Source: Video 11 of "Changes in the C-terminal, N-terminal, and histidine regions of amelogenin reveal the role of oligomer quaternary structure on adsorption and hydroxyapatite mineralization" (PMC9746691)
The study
Amelogenin is a protein needed for tooth enamel formation. The authors made recombinant amelogenin in E. coli, either wild type (rpM179) or with selected residues removed, and tested how these proteins interact with calcium phosphate mineral. No cells are filmed.

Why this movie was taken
It belongs to a series comparing the proteins at low and higher concentration. Here the protein is H8, lacking eight histidines of the central region, at 125 µg/ml (ppm) in 25 mM Tris-HCl, pH 8.0, at ambient temperature. The substrate is the (100) face of a micron-sized hydroxyapatite single crystal, imaged in liquid by in situ atomic force microscopy. There is no fluorescent marker; the colour scale presumably shows surface height, brighter being higher (no colour bar is visible). Single panel, 46 frames. The printed clock runs from 0 to 121.23 min; the paper defines time zero as injection of protein into the liquid cell. Scale bar 200 nm.

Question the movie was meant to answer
Does the crystal surface change after H8 is added at this concentration, and if so how, where and how fast?

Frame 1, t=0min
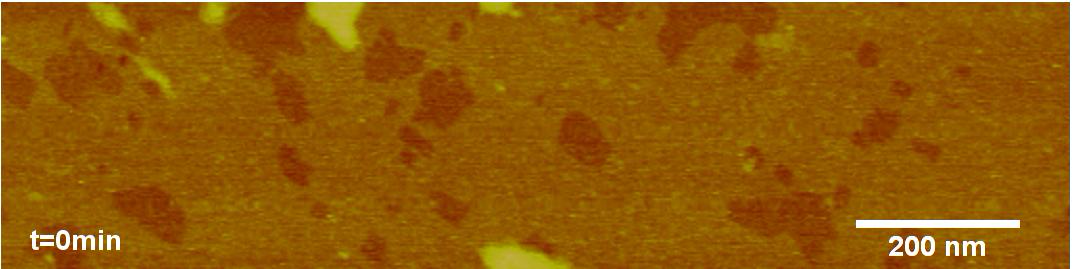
Amelogenin is the main protein of forming enamel, where ameloblasts secrete it around thin, elongating apatite crystals. It is known to self-associate into oligomers and nanospheres through its largely hydrophobic sequence, while its charged termini, especially the C-terminus, help it hold onto mineral. Its central region is rich in histidines, which take up protons at mildly acidic pH but should be mostly neutral at pH 8. H8 lacks eight of them, so the experiment asks whether their loss alters how the protein binds and assembles on the (100) crystal face. Protein could adsorb as raised particles or a film. Alternatively, the mineral itself could dissolve or rearrange, since the stated buffer contains no added calcium or phosphate.

At injection, the crystal presents a broad, nearly flat terrace interrupted by irregular pits, tens of nanometres to about 100 nm across. Their similar shade and fairly flat floors suggest a common shallow depth, probably left by etching or incomplete growth before the protein arrived. A few taller elongated patches could be upper mineral layers or pre-existing deposits; height alone cannot identify them. No protein layer is recognisable yet, and the fine speckle is close to scan noise, so single adsorbed molecules cannot be excluded. These pit edges now provide the reference for later change.

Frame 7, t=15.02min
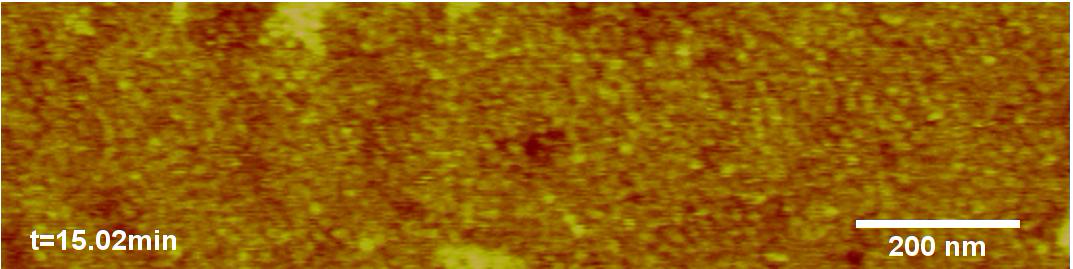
H8 has very probably adsorbed over nearly the whole crystal face, and most of this happened within the first 2.15 min. By then densely packed grains, roughly 10–20 nm wide, had replaced the smooth terrace and blurred most pit outlines, while the taller patches persisted, showing that this is still the same area. Grains of this width probably represent small oligomers rather than single molecules, although the AFM tip broadens them. Losing eight histidines therefore does not prevent binding here; the charged termini probably provide enough contact with the mineral.

A slower phase follows. Between 2 and about 8 min the many deep gaps shrink and the layer evens out, probably as more protein fills vacancies and neighbours rearrange. It then changes little to 15 min. Allowing for drift, the original pits still lie below the terrace by about as much as before injection, and the isolated central pit is the most obvious. A film of similar thickness therefore probably covers pits and terrace alike and follows the relief. Mineral deposition would tend to level the pits, and rapid, face-wide graininess without added calcium or phosphate also favours protein.

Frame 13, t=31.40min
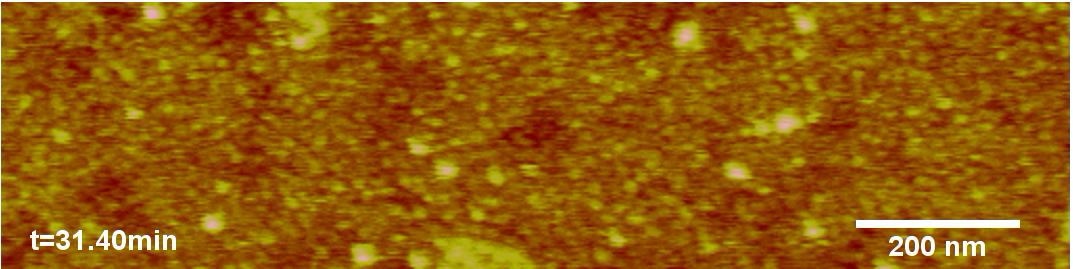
H8 now appears to build upward from its first layer. Against the quiet background of 15 min, isolated taller particles, roughly 20–35 nm across, emerge from about 18.5 min and number around fifteen by 31 min. They sit almost entirely over the former terrace: only one at most lies over an original pit, although pits make up about a sixth of the face, so the sunken film seems a poorer place to attach. With the mineral largely covered, they probably attach through protein–protein contacts, either as assemblies landing from solution or as oligomers added to existing grains. Amelogenin is known to form nanospheres of 20–100 monomers above about pH 7.2 (PMC9850436), but shape alone does not identify these as nanospheres.

At one site, two low neighbouring grains become taller and coalesce into a larger cluster over about 10 min. Most particles stay in place from scan to scan, while a few fade, so attachment is firm for most and perhaps reversible for some. The central gap does not become shallower, so the film over that pit is not catching up with its surroundings. Mineral nuclei remain possible, since the crystal could release ions, but height cannot separate them from protein.

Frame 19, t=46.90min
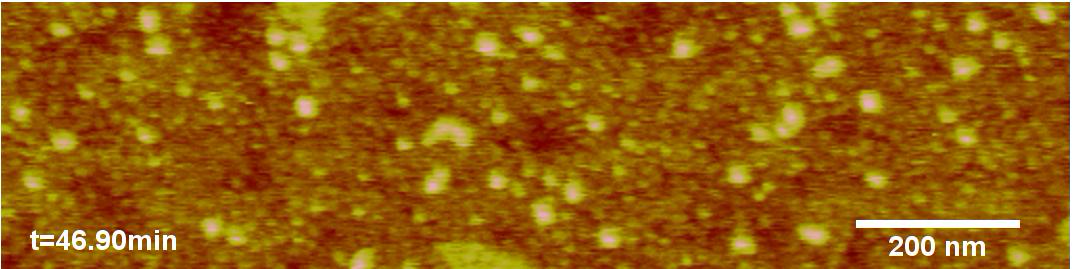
H8 second-layer growth speeds up: the taller particles roughly triple, from about fifteen to nearly fifty, with most of the gain after 36 min. Most stay 20–35 nm across, so the layer grows mainly by adding similar-sized units rather than by steadily enlarging a few. That fits continued arrival of preformed oligomers, or their assembly on the film up to a preferred size.

Some units join into larger assemblies. Beside the central gap, one particle appears at 36.30 min, becomes a pair by 38.93 min, and forms a curved chain about 60 nm long by 46.90 min; just below it, separate particles draw into a compact doublet. Joining is not the general rule, however: across the face, newcomers lie within 30 nm of an existing particle no more often than chance predicts, so attached particles do not measurably recruit neighbours. Most particles also keep their places between scans, so the units are anchored to the film while their outlines and contacts change. Such changes suggest soft protein more than rigid mineral nuclei, although the tip could nudge loose particles. The base film looks unchanged, and the original pits, including the central gap, remain low and sparsely populated.

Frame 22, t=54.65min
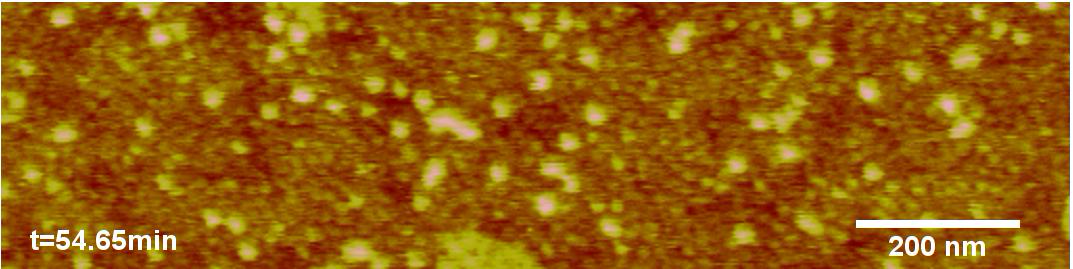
H8 keeps adding to its second layer, increasingly as small oligomers settling among particles already there, and the number of taller particles rises from nearly fifty to about seventy. Several low particles appear between the curved chain and the upper taller patch, and one new particle lodges beside the chain by 49.68 min and stays. At the rim of the central gap, a particle that was already low at 46.90 min becomes taller by 52.17 min, yet the gap itself does not fill, so it seems a poorer place for protein to hold on.

The assemblies also change shape in place. The chain loses its lower arm while its other end extends, turning an arch into a nearly straight rod of similar length, about 60 nm, whereas the compact doublet below it barely changes. To the right, a tall pair flattens into a lower, irregular cluster; nearby, one particle fades by 49.68 min and a tall one occupies nearly the same site by 54.65 min. This exchange supports weak, reversible protein contacts over rigid mineral, though tip disturbance remains possible. Gains clearly outnumber losses, so growth continues.

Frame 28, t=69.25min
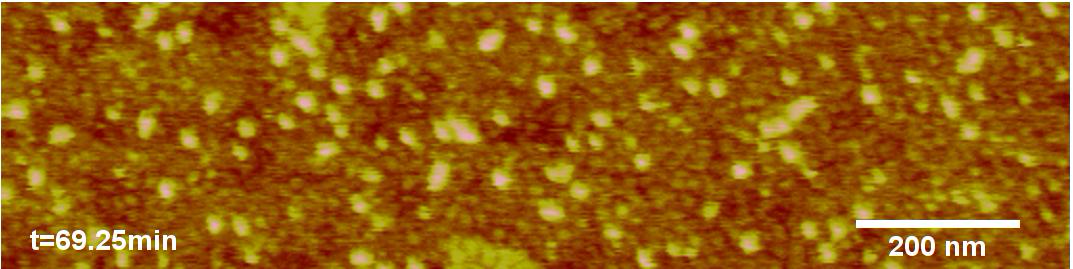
H8 assembly continues by a mix of new attachment and turnover, with gains still outpacing losses. Left of the chain, two particles appear by 59.40 min and persist, and another joins below by 61.85 min, though it looks flatter by 69.25 min. Meanwhile a well-established tall particle beside the chain breaks into low fragments by 61.85 min and does not recover, so even long-lived assemblies can come apart or detach.

Larger assemblies remodel in opposite directions. To the right, the low irregular cluster gains height and gathers into an oblique rod about 80 nm long, reversing its earlier flattening. The central rod loosens into a lobed arch, then by 69.25 min is compact again and shorter. The nearby doublet hardly changes, arguing against the tip disturbing everything equally; contact strength probably differs among assemblies. Rods could form as oligomers link side by side, but no shared direction shows the crystal lattice guiding them. The central gap stays unfilled.

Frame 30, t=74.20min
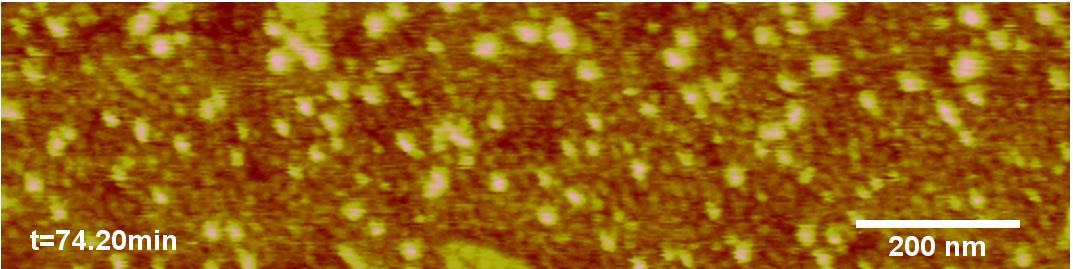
H8 mostly reshapes existing assemblies in place over these 5 min, with only a small net gain in particles. About nine in ten particles are found at the same site in the next scan, so the changes are local. The oblique rod to the right breaks into a beaded string by 71.73 min, then into two shorter pieces with low fragments beneath. Its beaded break-up supports the idea that rods are oligomers joined side by side by weak contacts. The opposite happens farther right: two separate particles become bridged by 71.73 min and form a tapering rod about 60 nm long by 74.20 min.

The central rod loosens again into a lower, branched cluster, and a small particle appears just below it, perhaps a shed oligomer or a new arrival. Below the central gap, a broad particle shrinks to a faint remnant, while the compact doublet nearby persists.

Many particles in the upper half look wider at 74.20 min while those in the lower half do not, which more likely reflects changed tip contact during the scan than simultaneous growth. The gap remains unfilled, and the base film appears intact.

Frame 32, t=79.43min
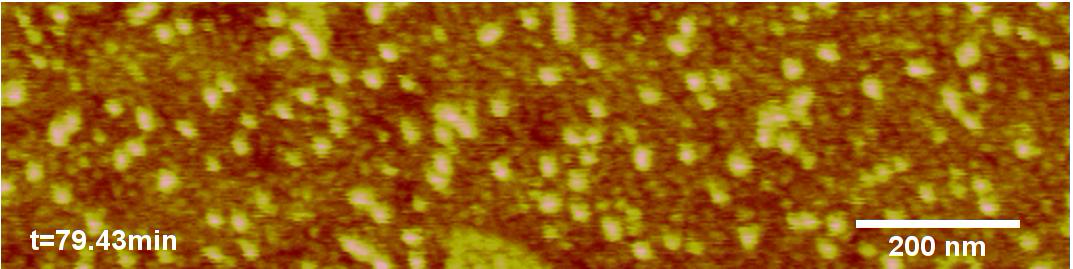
H8 keeps growing its second layer, with about 15–20% more taller particles than at 74.20 min, while its assemblies keep linking and separating at their sites. Below the central gap, several low particles become better defined or appear between existing ones. Farther right, a barely visible spot becomes a distinct particle by 76.57 min and remains, consistent with new or growing oligomers.

Joining now outweighs break-up. On the right, the two pieces of the former oblique rod reconnect with lower fragments into a branched cluster about 80 nm across. At far right, the tapering rod splits into two particles by 76.57 min, then is bridged again by 79.43 min. Near the upper edge, a rounded particle elongates into a short rod, partly leaving the field with drift. The central cluster thickens, and the doublet below it, stable until now, stretches into two lobes. These reversals further suggest that rods are weakly linked subunits that stay close together.

By 76.57 min particles in the lower half look as wide as those above, so the change in tip contact has spread to the whole scan and may exaggerate some joining; the rise in number does not depend on it. The gap stays unfilled.

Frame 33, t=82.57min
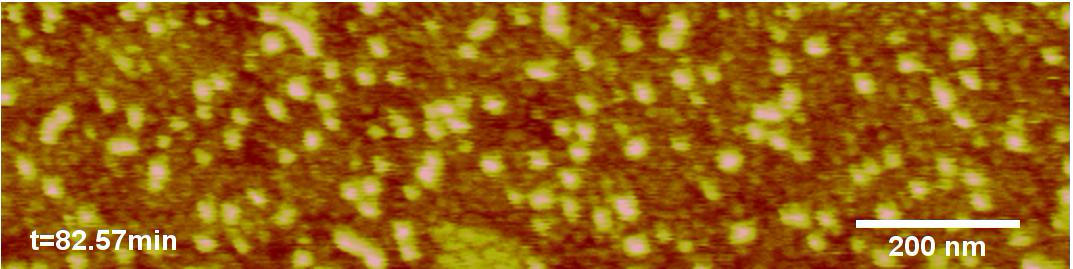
H8 adds to its second layer strongly in this one scan, with nearly 20% more taller particles than at 79.43 min, many of them small units rising between existing ones. It also changes an assembly's number of units. Left of the doublet, a linked pair becomes a triangle of three touching particles, each about 20–25 nm wide and together about 50 nm across. A third oligomer may have joined, or the elongated upper lobe may have been two units that moved apart. Either way, the triangle shows that subunits need not link end to end, so rods are probably only one of several weakly held arrangements.

Other contacts shift too. The central cluster loosens into three distinct lobes, while the doublet below draws back together, so its stretching was reversible. A small particle appears between them, close to where one was seen at 74.20 and 76.57 min, so the site probably gains and loses protein or height repeatedly. The branched cluster on the right becomes more compact, and the far-right bridged pair stays joined as a rod. The central gap remains unfilled.

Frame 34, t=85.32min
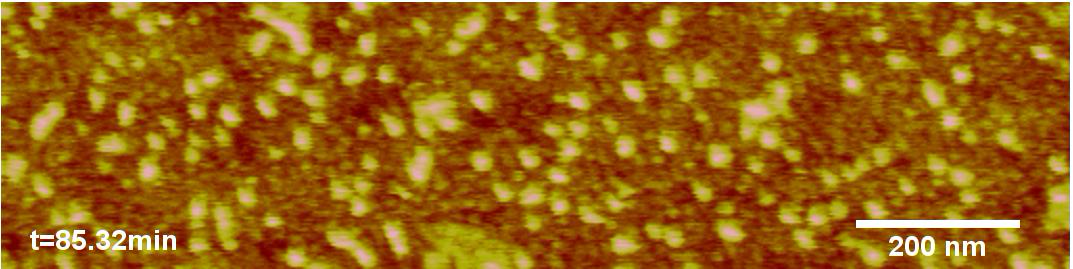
H8 adds a few more particles to its second layer, with gains outnumbering losses about two to one, while neighbours keep changing contacts. The three-unit triangle keeps its arrangement for a second scan, although its members look lower and the bottom one slightly more separate, so this shape can last at least a few minutes.

Just above it, two touching particles become one compact, oblong particle while their left neighbour shrinks to a faint remnant. The pair probably packed more closely; material passing from the shrinking neighbour is possible, but loss to solution would look the same. The small particle between triangle and doublet thins into a low, slanted streak, whereas the doublet remains a cohesive short rod. In the central cluster, the upper lobes broaden and lose definition, partly reversing their separation.

Near the upper edge, a tall short rod narrows at its middle and begins to resolve into two units, with part of it outside the field, while to the lower left another particle lengthens into a rod roughly 50 nm long. Such opposite changes in one scan again favour local, weak protein contacts.

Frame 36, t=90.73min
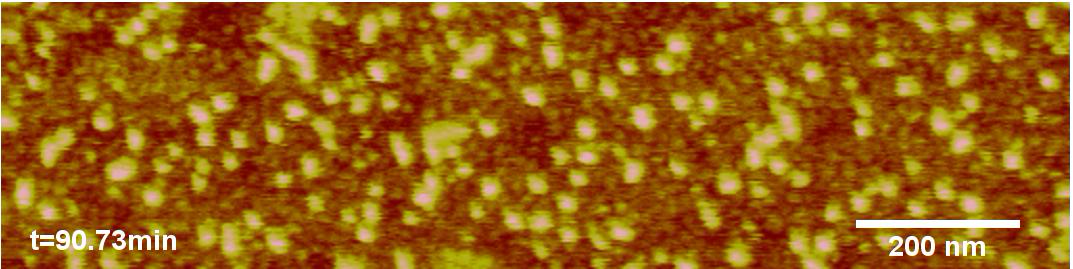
H8 continues to add a few particles to its second layer, and two large assemblies change from compact to extended. The central cluster sends a tapering arm toward the particle beside the gap by 88.33 min. By 90.73 min this arm is lower and nearly meets its neighbour, while a small oligomer shows again just below the cluster, close to where one was seen at 82.57 min, so this site probably gains and loses protein. On the right, the compact branched cluster opens into a narrow, bent chain roughly 90 nm long. Both changes fit units relinking with close neighbours through weak side-by-side contacts.

The triangle keeps its three units to 88.33 min; at 90.73 min its left member is much lower but still at the same site, so it has lost height rather than moved away. Protein may have left it, or the tip may have tracked a soft unit poorly. The doublet narrows at its waist but stays joined. The slanted streak beside the triangle has become a compact particle again.

The gap remains unfilled. Drift brings fresh crystal into view, so the small rise in number is less certain than earlier gains, but within the shared area arrivals still outnumber departures.

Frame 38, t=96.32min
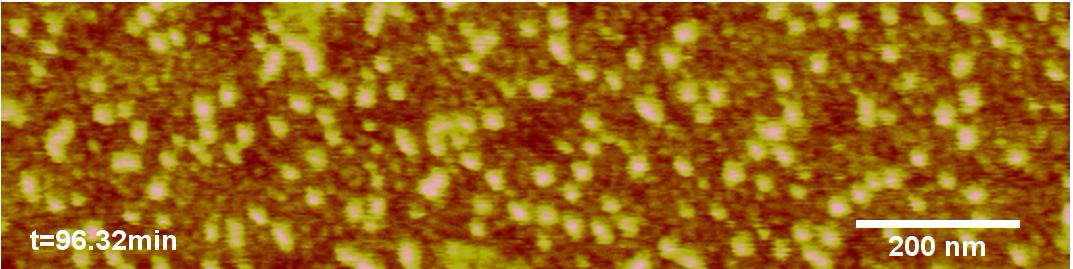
H8 continues to relink its second-layer units while slowly adding more, about 8% more taller particles than at 90.73 min. At the lower right, a slanted, beaded chain about 80 nm long is clear by 93.67 min and still linked at 96.32 min. Its upper units already lay in this line, touching or nearly so, from about 82 min; the new feature is a further unit at its lower end and tighter contact. This supports rods forming from units already held side by side rather than landing whole.

Other links fail. The long bent chain nearby breaks into a lower cluster plus separate particles, then partly reconnects, while a pair on the left bridges for one scan and separates again. The central cluster opens into a hollow arch and becomes lower, whereas the doublet below it frays and then gathers into one compact, tall particle.

Right of the gap, a rounded particle lengthens from about 30 to 45 nm and stays so for two scans, apparently by closing up with the smaller unit above it. The gap remains unfilled.

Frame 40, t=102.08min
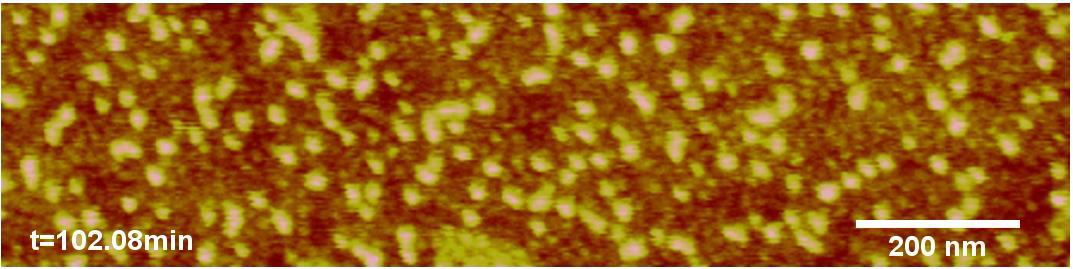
H8 adds steadily to its second layer, about 7% more taller particles than at 96.32 min, and two assemblies reveal their subunits clearly. The slanted chain at the lower right resolves into four particles, each about 20–25 nm wide, with narrowing or open contacts by 102.08 min, yet they hold their line. Particles across the face look slightly narrower in these two scans, so sharper tip contact probably helps to open the gaps seen between them. The fixed line still matters: the base film probably anchors each unit separately.

The compact doublet below the central cluster changes more. By 98.68 min it has stretched into a string of lobes reaching toward the cluster above, then by 102.08 min it has become one compact particle and a separate smaller one. Its earlier compactness was thus not permanent. Meanwhile the hollow arch above sharpens into a bent rod, whose arm then meets the particle beside the gap, probably joining a neighbour already there.

Just above the gap, a particle gains a neighbour by 98.68 min, and one oblong body replaces them by 102.08 min, suggesting closer packing, although the neighbour could have lost height or detached. The gap remains unfilled.

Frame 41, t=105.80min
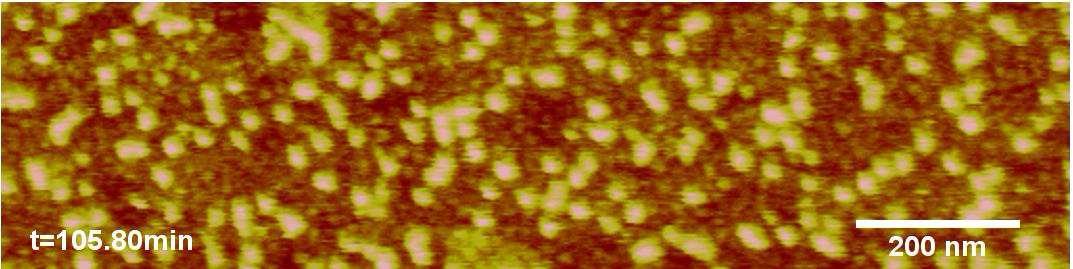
H8 adds only slightly to its second layer, while many neighbouring units now look joined. At the lower right, the upper three particles of the slanted chain read again as a beaded rod while the lowest stays nearly separate. Particles over the whole face look about 10–15% wider in this scan, so a blunter tip could close such narrow gaps without any new bond. The secure point is that these units have kept their line through open and closed contacts, as individually anchored oligomers would.

Just right of that chain, four lower particles become taller and gather into two joined pairs that nearly touch. Neighbours above them change less, so local packing or added protein may contribute beyond the tip effect. Below the central gap, neighbouring units also become a thick, slanted body.

The central bent rod thickens into a branched cluster, and its arm no longer clearly meets the particle beside the gap. Below it, the compact particle stretches into a short rod while its separated fragment stays apart. Above the gap, a small particle again lies left of the oblong body, where the neighbour stood at 98.68 min, so the two had probably not fused. The gap remains unfilled.

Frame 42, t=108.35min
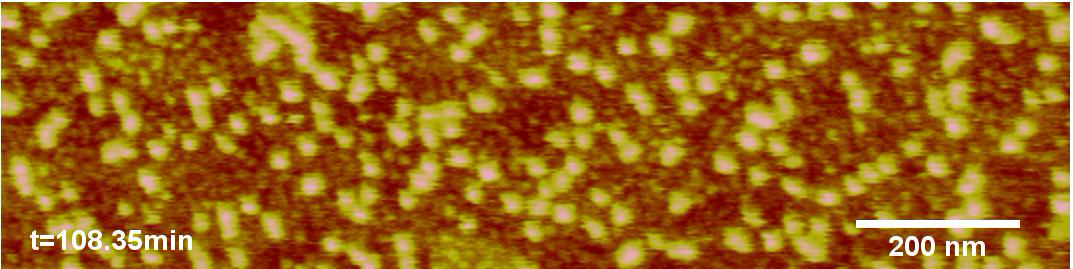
H8 units keep changing contacts within the second layer, and for the moment arrivals and losses are about equal. The central branched cluster spreads into four lobes arranged as a rough square about 50 nm across, each lobe 20–25 nm wide and joined to its neighbours by lower material. Its fused arms lose height while the particles around them stay tall, so the tip is unlikely to explain this. The subunits probably moved apart slightly over the film, although some protein could have left.

Below it, the short rod pinches into two touching particles, and the fragment that had separated earlier now almost meets the lower one. This is close to a three-unit string, and supports these fragments staying nearby and rejoining.

At the lower right, the upper three units of the slanted chain remain linked. Near the upper taller patch, a neighbouring particle now appears bridged to the patch's edge. The small particle left of the oblong body has faded for the second time at the same site, which suggests repeated loss and regain of height or protein there. The gap remains unfilled.

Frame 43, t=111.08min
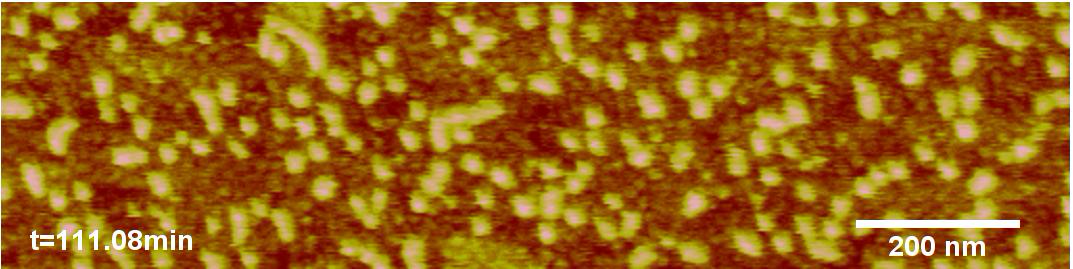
H8 relinks its second-layer units again, and the central square regains continuous arms within one scan. Its left and upper lobes fuse into a bent rod, with a side arm about 40 nm long. The upper arm reaches the particle beside the gap, giving a nearly continuous ridge of about 80 nm. Contact at this place was also seen at 102.08 min. This fits two neighbours repeatedly making and losing a weak protein–protein bond while both stay on the film. The square's fourth lobe is left out as a compact, separate particle, so its subunits do not all move together.

On the right, the upper units of the loose lobed cluster similarly draw into a slanted rod about 60 nm long. Below the centre, the two-particle rod stays joined, while a low particle appears nearby, either shed or newly attached. The lower-right chain remains linked. Coverage shows no clear net growth in this interval, and the gap remains unfilled.

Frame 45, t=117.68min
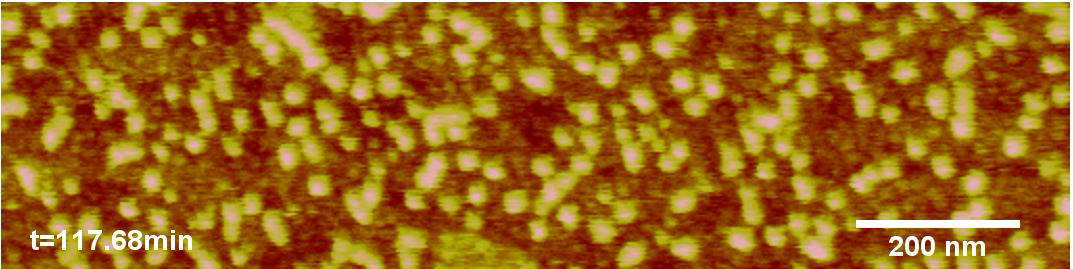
H8 growth resumes after a pause of several minutes: taller particles are about 10% more numerous at 117.68 min than at 111.08 min, nearly all of it in the last scan. Two newly joined rods also hold together across two scans. Below and right of the gap, a loose cluster draws into a slanted rod about 80 nm long by 113.60 min, and by 117.68 min it reaches toward the particle at its upper end. At far right, neighbouring particles fuse into a rod about 70 nm long that also persists. Because these units were already on the film, this again favours side-to-side joining over rods landing whole. The two rods point in different directions, so the crystal lattice still shows no guiding role.

Elsewhere bonds fail. The central rod keeps its long arm to 113.60 min, then contracts into a compact arch, leaving the particle beside the gap separate once more. Below it, the two-particle rod has parted into a short rod and a nearby unit. The rod on the right loosens into a branched cluster. The gap remains unfilled.

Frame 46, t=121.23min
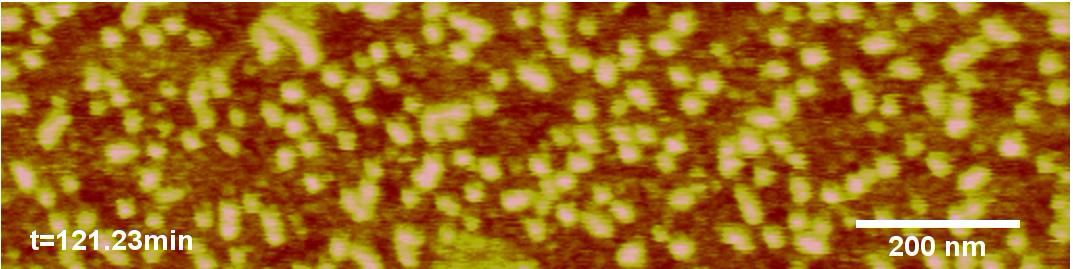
H8 is still relinking its second layer in the final scan, with little net change since 117.68 min, and both rods that had lasted two scans now come apart. The slanted rod below and right of the gap separates into several particles that stay nearby. At far right, the rod's upper end links instead to a neighbour above it, forming a new oblique rod, while its lower units remain as a loose cluster. This looks like partner exchange between units that stay where they are, so the earlier persistence did not mean stable bonding.

Right of the gap, low fragments give way to three compact particles, each roughly 25 nm wide, probably by local regrouping, though exchange with solution is possible. The gap remains unfilled.

Over two hours, H8 probably formed a film within minutes, then added a second layer from about 18 min that kept growing: about 90 taller particles at 69 min became about 190 here, with a slower rise after about 102 min. Most of those present at 69 min still have a particle at the same site, so the layer grows by adding anchored units whose contacts and outlines keep changing. Height alone cannot exclude some mineral beneath.

